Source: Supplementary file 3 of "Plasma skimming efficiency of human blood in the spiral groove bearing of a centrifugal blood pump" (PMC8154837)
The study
The authors circulate donated human blood at 37 °C through a closed circuit with a transparent centrifugal pump (4000 rpm, 5 L/min). Its impeller floats on hydrodynamic bearings. They image the bottom spiral groove bearing to measure plasma skimming, meaning a lower hematocrit (red cell volume fraction) in the narrow ridge gap than in the circuit.

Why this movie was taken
It is one of a series at different circuit hematocrits, set by adding phosphate buffered saline; here 25%. Single greyscale view, unlabelled cells, xenon lamp illumination, high-speed camera with zoom lens (15,000 frames/s, shutter 1/900,000 s). The camera was set to view one groove and one ridge; no label in the frames says which region is which. The bearing gap is estimated in tens of micrometres. No clock or scale bar is printed; many stored frames are repeats, so real time per stored frame is unsure.

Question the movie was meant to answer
How much of the ridge area do red blood cells occupy at this hematocrit, and does this vary as the impeller rotates?

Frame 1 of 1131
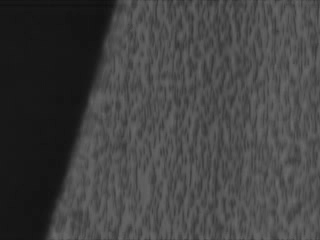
Human red cells, diluted to a circuit hematocrit of 25%, are being sheared between the spinning impeller and the stationary pump wall. The bearing's grooves draw blood in and pressurise it, so a thin film over the ridges keeps the impeller afloat. The uniformly dark area is probably a groove, where deeper blood absorbs most of the light, and the lighter area across the slanted edge is probably the ridge. There, hemoglobin absorption and scattering likely make single or overlapping cells dark against plasma.

In narrow channels elsewhere, deformable red cells drift away from walls, so a side gap can draw mostly plasma while the cells stay in the main stream. The experiment asks whether this plasma skimming thins out cells over the ridge, and whether their coverage varies as the impeller rotates.

At this instant the ridge film still carries many cells: fine dark streaks fill it right up to the groove edge, with lighter plasma between them and a diffuse darker band suggesting uneven cell density or lighting. The streaks share one orientation, consistent with cells stretched along the shear, though at this speed cells could move micrometres during the exposure, so blur may add length. Overlap prevents reading hematocrit directly from covered area, and one frame cannot show skimming or its variation.

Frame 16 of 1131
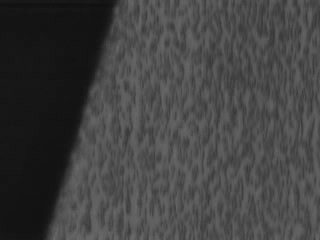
Red cells keep streaming through the ridge film so fast that the population in view is replaced between distinct exposures: no streak can be followed from one to the next, so cell speed and direction cannot be read. The ridge edge stays put, whereas an impeller at 4000 rpm would turn about 1.6° per camera frame. The grooves therefore probably belong to the stationary wall, with the impeller surface dragging blood past them. The streaks keep a shared orientation, as expected of sustained shear.

Cells still fill the film up to the groove edge, and no wide cell-free zone opens, so coverage shows no clear rise or fall. The diffuse dark band does move: over the first few exposures it slides across the ridge away from the groove, fades near the far side and is gone, leaving only weak shading. Fixed lamp shading cannot do this. It could be a slanted feature of the rotating impeller passing behind the cells, or a travelling difference in cell density or film thickness. This interval is only a small part of a rotation, too short to test variation over a full turn.

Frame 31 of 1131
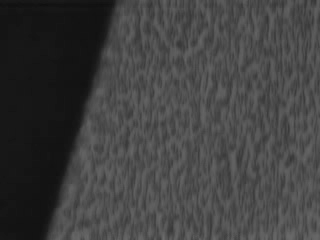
Red cells still pack the ridge film up to the groove edge as aligned streaks. No wide plasma-only zone opens, so shear and cell supply look sustained, with no clear fall in coverage.

What varies is broad darkening. A strong dark band, roughly parallel to the groove edge, first appears on the groove side, lies well across the ridge in the next distinct exposure, reaches the far side in the one after, and has gone by the current frame. Streaks and pale plasma gaps remain visible inside it, so it is probably not a solid clump of cells. So fast a passage fits a slanted feature of the rotating impeller better than slow drift, although a travelling change in cell density or film depth is possible. If it is on the impeller and travels along the streaks, its advance away from the groove means the impeller surface is moving from groove to ridge across this edge, dragging blood the same way.

Small dark spots also appear over the ridge, each too briefly to follow; they could be cell clusters or impeller surface marks. Showing a link to rotation would need the band to recur at the impeller's period, about 15 ms.

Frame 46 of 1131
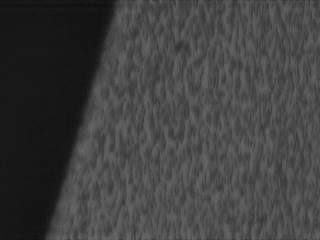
Red cells continue to stream through the ridge film at much the same apparent density. Their streaks are replaced between exposures yet keep one orientation, so shear and cell supply look steady, and the strong dark band does not return. Close to the groove the cell pattern is often coarser and rounder, with a narrow, smoother pale margin along parts of the edge; farther away it is finer and more elongated. Local plasma enrichment or slower shear where blood crosses the edge could explain this, but so could defocus at the step.

I should correct my last note: one small dark spot over the ridge recurs in nearly the same place while cells rush past, so it is probably fixed to the stationary wall or window, as a deposit or surface mark. Two larger spots, by contrast, appear briefly, one beside the groove, and are gone soon after; they could be cell clusters carried by the flow or marks on the impeller. Neither changes overall coverage, so variation with rotation remains unshown.

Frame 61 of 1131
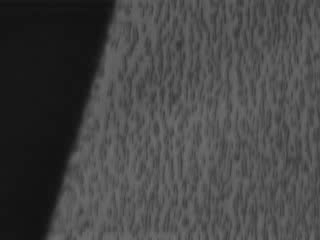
The red cells over the ridge are beginning to thin out. At first they form the same dispersed, sheared suspension, with aligned streaks replaced between exposures. Then, over the last few distinct exposures, the streaks separate, the plasma gaps between them widen and the whole ridge becomes paler, reaching a brightness slightly beyond earlier swings. Cell coverage falls by roughly a sixth. Wider gaps as well as more light suggest fewer overlapping cells in the light path, not just brighter illumination; a locally thinner film or a cell-poorer stretch of blood could each produce this. It is too recent to say whether it will last.

A soft-edged, round dark spot several streaks wide appears once, far from the groove, and is gone by the next distinct view. Ordinary red cell stacks (rouleaux) break up under much weaker shear in other flow studies, so the loose-cell-cluster explanation I offered earlier now looks less likely. Its blur and roundness among stretched cells fit an out-of-focus mark on the impeller better, though a compact platelet clump is possible. A return once per rotation would favour the mark. The small fixed spot persists faintly, probably masked at times by passing cells.

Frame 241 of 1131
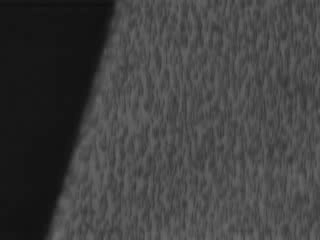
The red cells over the ridge thin out and then crowd back within this interval. The clearing under way at the last note deepens almost at once: streaks become slender and separate with wide plasma gaps, at about two-thirds of the later, crowded coverage. Cells then return, thin again more mildly, and afterwards stay crowded and merged for most of the rest, with the ridge markedly darker. Coverage and darkness change together, so more cells probably lie in the light path when the ridge darkens. A deeper film or blood richer in cells would each do this, and the images cannot separate the two.

A broad dark band also crosses the ridge during the crowded phase, at a different slant from the earlier one, with cells still resolvable in it.

Compact, soft-edged dark spots appear repeatedly, not just once, at different places and each in a single distinct exposure. So many brief sightings fit marks scattered over a fast impeller surface better than rare platelet clumps. The thinning and crowding resemble a cycle, but this stretch alone does not show that the pattern repeats with each rotation.

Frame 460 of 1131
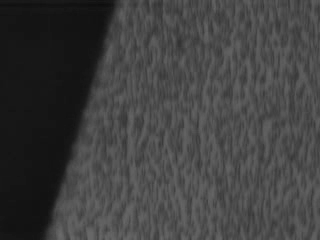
Red cell coverage over the ridge now shows a repeating cycle locked to the impeller. Early on, the cells thin to slender, separate streaks with wide plasma gaps over nearly the whole ridge, crowd back, thin again somewhat less, and crowd again; a third clearing comes shortly before the current frame. These are reversible changes in how many cells lie in the light path, not just changes of focus or light, because gaps open between individual cells.

The last clearing follows the one near frame 65 by about 376 stored frames. The strong slanted band, which again advances away from the groove, and several compact dark spots return after the same delay. At least every second stored frame is a new exposure, so at 15,000 frames/s that delay lasts between 12.5 and 25 ms, a range that includes one 15 ms rotation but neither half a turn nor two. The bands and spots are therefore probably impeller features, and coverage probably varies with impeller angle.

An impeller that is tilted, or whose surface height varies around the turn, would thin and deepen the film at this place once it comes round. A rotation-linked change in how many cells the groove flow delivers is the alternative. The small fixed mark persists, as expected of something on the stationary side.

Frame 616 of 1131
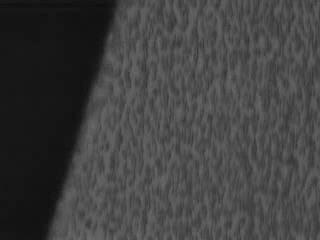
The red cells in the ridge film are in the crowded part of their cycle for this whole interval: streaks merge, plasma gaps narrow and the ridge darkens to its lowest level near the middle, with only mild thinning before and after. The same sequence occurred one rotation earlier, between about frames 84 and 240, including a dark band crossing at the same slant. Coverage at this place thus follows impeller angle, while cells are continually replaced.

This does not argue against plasma skimming. If the groove flow already delivers cell-poor blood to the ridge, continual replenishment would hold a reduced average hematocrit constant rather than thin the cells progressively. Partial exclusion would probably spare cells some of the damaging shear here, but measuring it requires the film depth and comparison with the circuit's 25%. A deeper film at this impeller angle would show more overlapping cells without any change in hematocrit.

Beside the groove the cell pattern is again slightly coarser and rounder than the fine streaks farther away, so this is a recurring spatial difference, though slower shear and defocus at the step remain possible causes.

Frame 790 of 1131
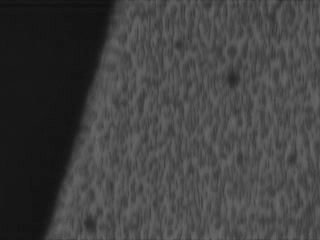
Red cells over the ridge go through the most open part of their cycle. Soon after the last note they thin to slender, widely separated streaks across nearly the whole ridge, the strongest clearing so far, at roughly 60% of the crowded coverage. They crowd back, thin strongly a second time, crowd again, and thin only mildly before the present, moderately crowded state. The same order and depth of clearings occurred one rotation earlier, so they are set by impeller angle. Cells return fully each time, so there is no lasting loss of supply.

A film that thins and deepens as the impeller turns would explain clearings of repeatable depth. A lower ridge hematocrit at those impeller angles, meaning stronger plasma skimming, could contribute, and the two cannot be separated without measuring the gap.

Several compact dark spots now lie among the cells at once, the strongest well away from the groove and another beside it. The same group, with the same spacing, was in view near frame 37, two rotations ago, so these are marks on the impeller rather than carried aggregates or platelet clumps. A much fainter fixed mark also lies beside the groove, close to where one of them now sits.

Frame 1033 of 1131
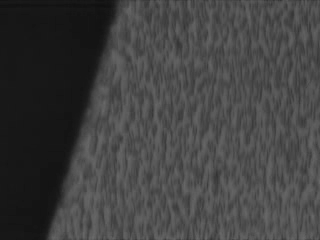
Red cell coverage over the ridge completes its cycle again. It thins briefly soon after the last note, as it did near frames 65 and 440. It then stays crowded and overlapping for most of the interval, apart from two slight thinnings, and finally opens into thin, separate streaks with wide plasma gaps even far from the groove. By the current frame the streaks have crowded together again. Brightening alone would not open such gaps, so fewer cells probably lie in the light path during the clearings. This late clearing resembles those near frames 260 and 640, one and two rotations ago.

The impeller may tilt or wobble, narrowing the gap locally at one angle so that fewer cells fit in its depth or more are excluded. A stray cell-poor parcel from the groove would not return on schedule. Thinning alone could cut overlap without lowering hematocrit, so stronger plasma skimming at these angles is plausible but unproven.

Supply and loss therefore balance over each rotation, not from moment to moment. The faint fixed mark beside the groove is visible when cells thin out, while the stronger spot seen there at the last note does not stay, as expected of an impeller mark.

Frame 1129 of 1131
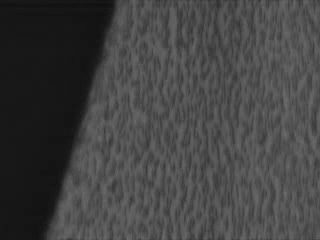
The red cells over the ridge thin out again and then return, as they did at this impeller angle near frames 325 and 700. Crowded, merging streaks give way across most of the ridge to separate, slender cells with wide plasma gaps. This state lasts through many distinct views before cells crowd back, and by now the streaks are starting to separate again. Cells beside the groove often stay rounder than those farther in.

With a third appearance, each a rotation apart, a stray cell-poor parcel can be set aside. The ridge-wide swing fits a film that thins and deepens at set impeller angles, through tilt or uneven impeller height, or rotation-linked exclusion of cells. Fewer overlapping cells would also let more light return. Whether hematocrit itself falls is still unproven here, because film depth is not measured.

The current frame falls three rotations after the start, and a diffuse dark band again lies across mid-ridge as it did then, so the optical cycle has closed three times. Several soft dark spots pass singly at different places, most of them returning at places where they appeared a rotation before, as impeller marks should.

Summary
Red cells are carried as a thin, strongly sheared film between the spinning impeller and the pump wall. Blood in the groove (probably the dark region) supplies the ridge film that helps keep the impeller afloat. Aligned dark cells reach the groove edge with pale plasma between them, and are replaced between distinct exposures, too fast to track.

Coverage swings in a cycle that repeats every 376 stored frames. Cells thin to slender, separate streaks near frames 65, 260, 325, 440, 640, 700, 815, 1015 and 1075, and are most crowded around 150–240, 525–605 and 850–985. Each rotation contains about six swings of unequal depth. Broad dark bands (25–27, 401–403, 777–779; 157, 533, 909) and compact spots return on the same schedule, so they belong to the impeller.

At least every second stored frame is a new exposure, so 376 stored frames last 12.5–25 ms at 15,000 frames/s, which only one 15 ms rotation fits. The movie therefore covers about three rotations, or 45 ms, if no camera frames were skipped.

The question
Coverage does vary as the impeller rotates. Brightness one rotation apart matches almost exactly (correlation 0.98), dark-cell area nearly as well (0.95), while other delays match far less. Cell area falls by roughly a quarter to two-fifths from the crowded to the clearest phase, and returns each time.

The absolute share is less certain. Depending on the cut-off used to call something a cell, cells occupy about a quarter to a half of the ridge in the clearest phase and two-fifths to three-quarters in the crowded one. Overlap and blur affect both.

Occupancy is not hematocrit: a related study converts it using film depth (PMC11345322), which this movie does not give. The film may thin and deepen as the impeller tilts or its surface height varies. In the companion 10% movie, however, the ridge goes from almost cell-free to well filled within each rotation, more than a plausible change in depth alone, so plasma skimming itself probably varies with impeller angle there, and perhaps here. The six swings may reflect six repeated impeller features, such as vanes, which is a guess.

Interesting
Cells beside the groove look slightly rounder and coarser than the slender cells farther in (46, 616, 1129). Shear may stretch them more once they are over the ridge. The difference is small but recurs; defocus at the step could mimic it. Refocusing in steps, or rigid, glutaraldehyde-fixed cells, would test it.

The impeller probably drags cells from groove to ridge across this edge. The streaks cross the edge at a shallow angle, and the slanted impeller band moves away from the groove between exposures, by the amount expected if the impeller travels along the streaks in that direction. In a similar bearing, drag by the impeller is thought to carry cells from groove to ridge while shear lift holds them back (PMC11345322). I am fairly confident of the impeller's direction; the cells themselves are not tracked. Tracer beads imaged with paired, closely timed flashes would test it.

Compact moving spots are impeller marks, not aggregates, in most cases: about two-thirds of the strong ones reappear one rotation later at the same distance along the ridge's width, and a group seen near 37 returns near 789. Other faint spots never move and lie on the stationary side. The marks could serve as a built-in angle trigger, letting exposures at one impeller angle be averaged.

